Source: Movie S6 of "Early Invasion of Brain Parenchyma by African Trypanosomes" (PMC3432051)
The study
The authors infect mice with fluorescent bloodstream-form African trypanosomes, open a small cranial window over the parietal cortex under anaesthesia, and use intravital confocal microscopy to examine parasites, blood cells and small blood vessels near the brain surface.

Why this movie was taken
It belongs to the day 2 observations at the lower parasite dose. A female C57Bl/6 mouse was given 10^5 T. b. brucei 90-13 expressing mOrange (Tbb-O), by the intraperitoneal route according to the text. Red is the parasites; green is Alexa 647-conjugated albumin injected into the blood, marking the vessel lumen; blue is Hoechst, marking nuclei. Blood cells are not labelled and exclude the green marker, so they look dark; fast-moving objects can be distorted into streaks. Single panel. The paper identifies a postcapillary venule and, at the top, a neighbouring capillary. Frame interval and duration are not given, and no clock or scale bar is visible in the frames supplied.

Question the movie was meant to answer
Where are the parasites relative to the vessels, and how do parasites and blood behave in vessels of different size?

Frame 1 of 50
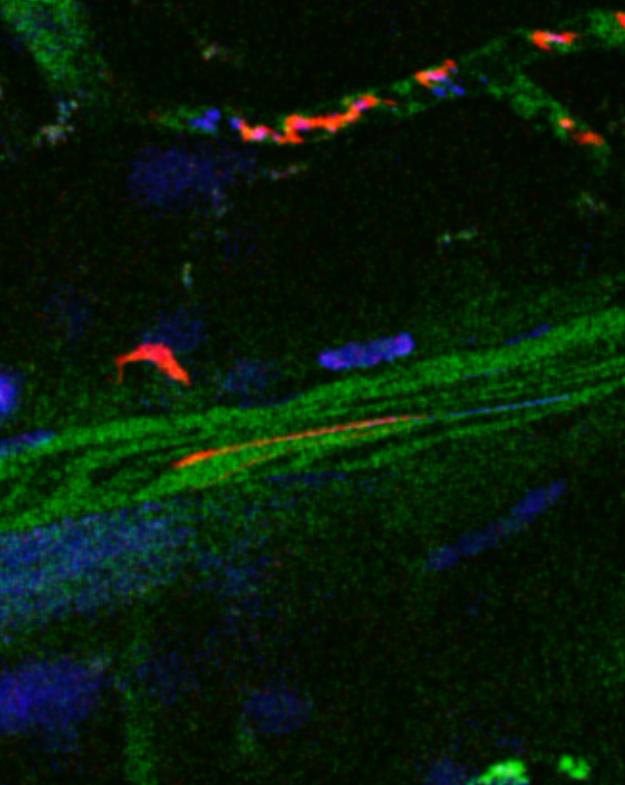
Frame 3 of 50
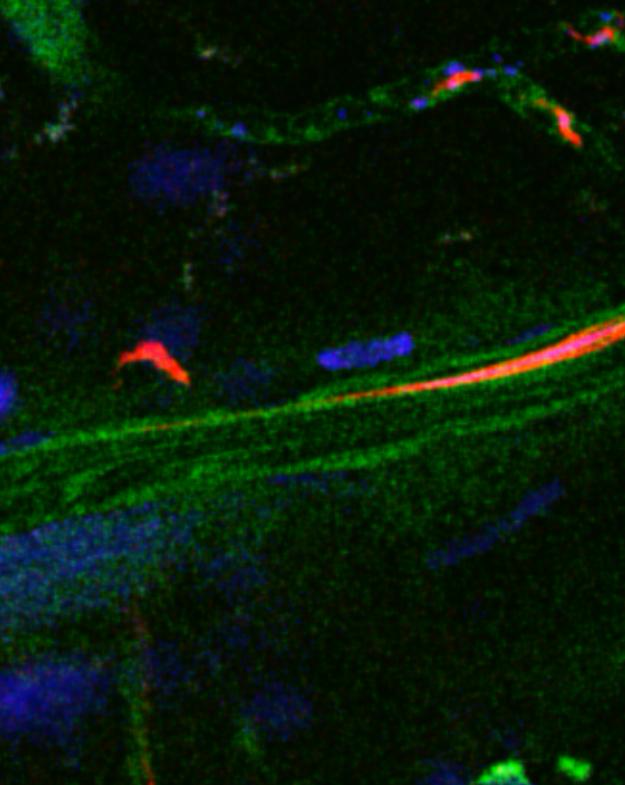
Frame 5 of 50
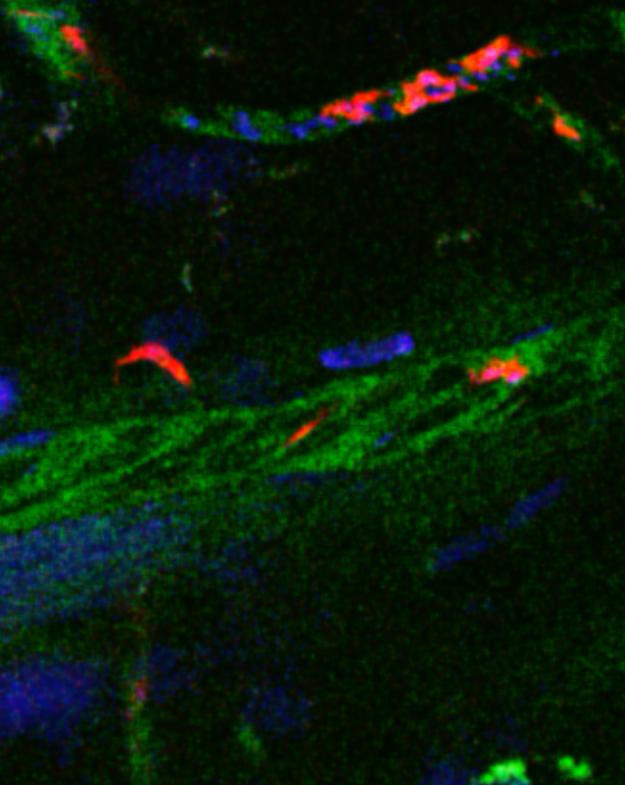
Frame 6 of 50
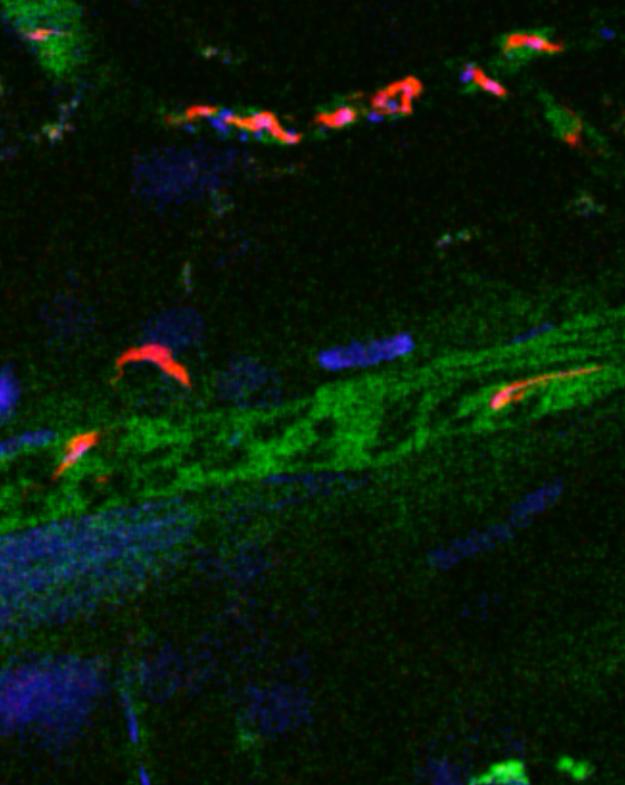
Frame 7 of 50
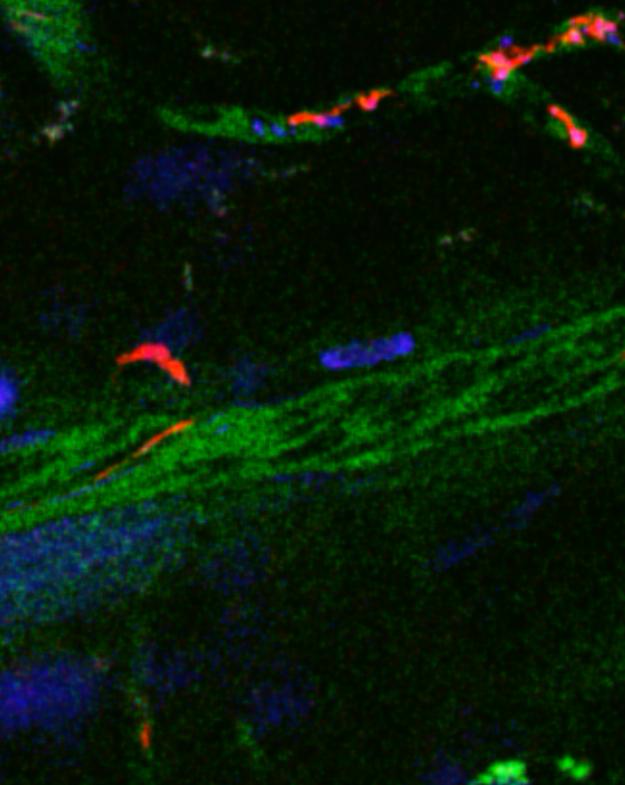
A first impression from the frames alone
A motile parasite seems held in the side branch with a fairly constant orientation while the main path turns over. Seen: mOrange signal occupies the same short stretch in nearly every supplied frame, while the adjoining capillary exchanges its contents. In many frames (e.g. 3, 17, 22, 23, 26, 34, 36, 38, 50) the Hoechst spot lies toward the deeper end and a thinner process points back toward the junction. Albumin surrounds it, so the lumen is not sealed. Established: trypanosomes normally swim with the flagellar tip leading. Inference: the repeated orientation favours one retained cell over successive look-alikes. It could be holding station by swimming against weak flow, be tethered at one end, or be wedged at a bend. Which end is flagellar is not proven.

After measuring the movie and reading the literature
Parasite lingers but turns round in capillary branch
In one tiny side branch of a mouse brain capillary, at least one swimming sleeping-sickness parasite is present in all 50 frames (roughly 80 seconds) while the neighbouring vessel renews its contents, but it does not keep one direction and is briefly joined by a second parasite, which suits free swimming in a branch with little flow better than a tether.

The first reader saw a parasite that seemed to stay in a short side branch of a brain capillary, always facing one way. The staying is real in this one branch; the fixed facing is not.

Local flow was not measured, no plug is visible, and successive frames about 1.6 s apart cannot prove that a cell is the same one. Those limits govern what follows.

The branch held parasite signal in 50 of 50 frames, against 50-80% for equal windows on the adjoining capillary. Its red profile resembles itself from frame to frame (about 0.55), the main path's does not (0.04). Drift and repeated frames do not explain this.

Polarity can be read where both the nucleus and the small posterior kinetoplast are visible, 19 of 50 frames. Posterior faces the junction in frames 7-11, the deep end in 14-21, the junction in 22-39 and the deep end in 50, with frame 20 corrected by eye. Two of these changes come before any second cell is seen. Frames 17 and 22, both cited for the same pose, are opposite; the spot used was generally the mid-body nucleus. In 6 frames (41, 43-47) two nuclei are present, and in 47 two separate bodies. One retained cell with stable orientation for the whole movie is therefore contradicted.

A lasting tether or wedge fits poorly with a cell that coils, wanders and changes direction in a roughly 7-um lumen. Little through-traffic fits better: no parasite-free blue particle was counted in the in-focus branch against 25-35 in each of 11 equal-area main windows, and red at the deep end stays at background although albumin continues there. Against this, green fluctuates as strongly near the mouth as in the main path, and an occluded limb in Movie S7 holds no parasite. Replacement of the resident at a polarity change remains possible.

Movie S3 is the closest positive control: in a capillary with interrupted flow a parasite stays and reverses (correlation 0.67), while the flowing S7 collateral gives 0.01. Figure 3 places a reversal within 1.5 s. The behaviour recurred in 1 of 4 other movies opened.

The source prints this branch unmarked in Figure 6 and attributes impaired capillary flow to arrested leukocytes. Zebrafish work reports repeated inversion of direction when flow stops. This is another instance of known behaviour. That such a branch could serve as a shared refuge is only a suggestion from one branch.

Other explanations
1. Lasting one-end tether: posterior changes side twice before the second cell appears and the centroid wanders. About 0.07; brief contacts not excluded.
2. Wedged at a bend: it coils and changes direction in a ~7-um lumen. About 0.04.
3. Holding station by swimming upstream: frames 22-39 alone fit (9 of 9 scored, flagellum to the deep end), but frames 14-21 are opposite. About 0.1; flow direction unknown.
4. Succession of cells in a slow branch: fits the polarity changes and two-cell phase; no empty frame and no cell at the deep end speak against steady transit. Replacement through the mouth at 11-14, 21-22 or 39-41 not excluded. About 0.25; it overlaps with low flow.
5. A dividing cell as the source of two nuclei: frames 22-39 show at most one bright nucleus, the second body is first seen at the mouth in 40-41, and bodies are separate in 47. About 0.05.
6. Image artefact: repeats and drift excluded. Loss of focus could hide part of the deep end but does not explain persistence.

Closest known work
Nearest: PMC3432051 (source, opened), S3/Figure 3: a parasite swims to and fro and reverses in a flow-interrupted brain capillary. Same species, tissue and behaviour. Left as new: only this instance, an open-mouthed branch beside an exchanging path, with two cells for part of the time.
PMC6759355 (opened, passages): T. carassii in zebrafish swims, tumbles and 'repeatedly invert[s] direction' when flow is interrupted; no attachment seen in arteries or capillaries. Different host and species.
PMC3499580 (opened, passages): T. brucei beat reversal, backward swimming and reorientation under confinement; in vitro.
PMC10745224 (opened, passages): procyclic T. brucei persist in V-shaped trap corners, flagellum- or posterior-first; in vitro.
PMC4400075 (opened, passages): trypanosomes in mouse meninges and vessels; no branch resident in the passages read.
PMC11865532 (not opened, abstract): T. congolense cytoadherence; different species and mechanism.

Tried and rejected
Green-pattern decorrelation as local flow: too few red-free pairs, inconsistent signs. Runs test on polarity: p = 0.07 with the raw automatic calls and 0.003 only after correcting frame 20 by eye; post hoc, so not used as proof of lasting epochs. First free-blue count over the whole branch (1 vs 103 and 35) included dim deep tissue; replaced by the in-focus matched windows. Higher green in branch parasites as albumin uptake: spill-over or overlap explains it equally. S7 occluded-limb correlation 0.74: static edge signal, no parasite.

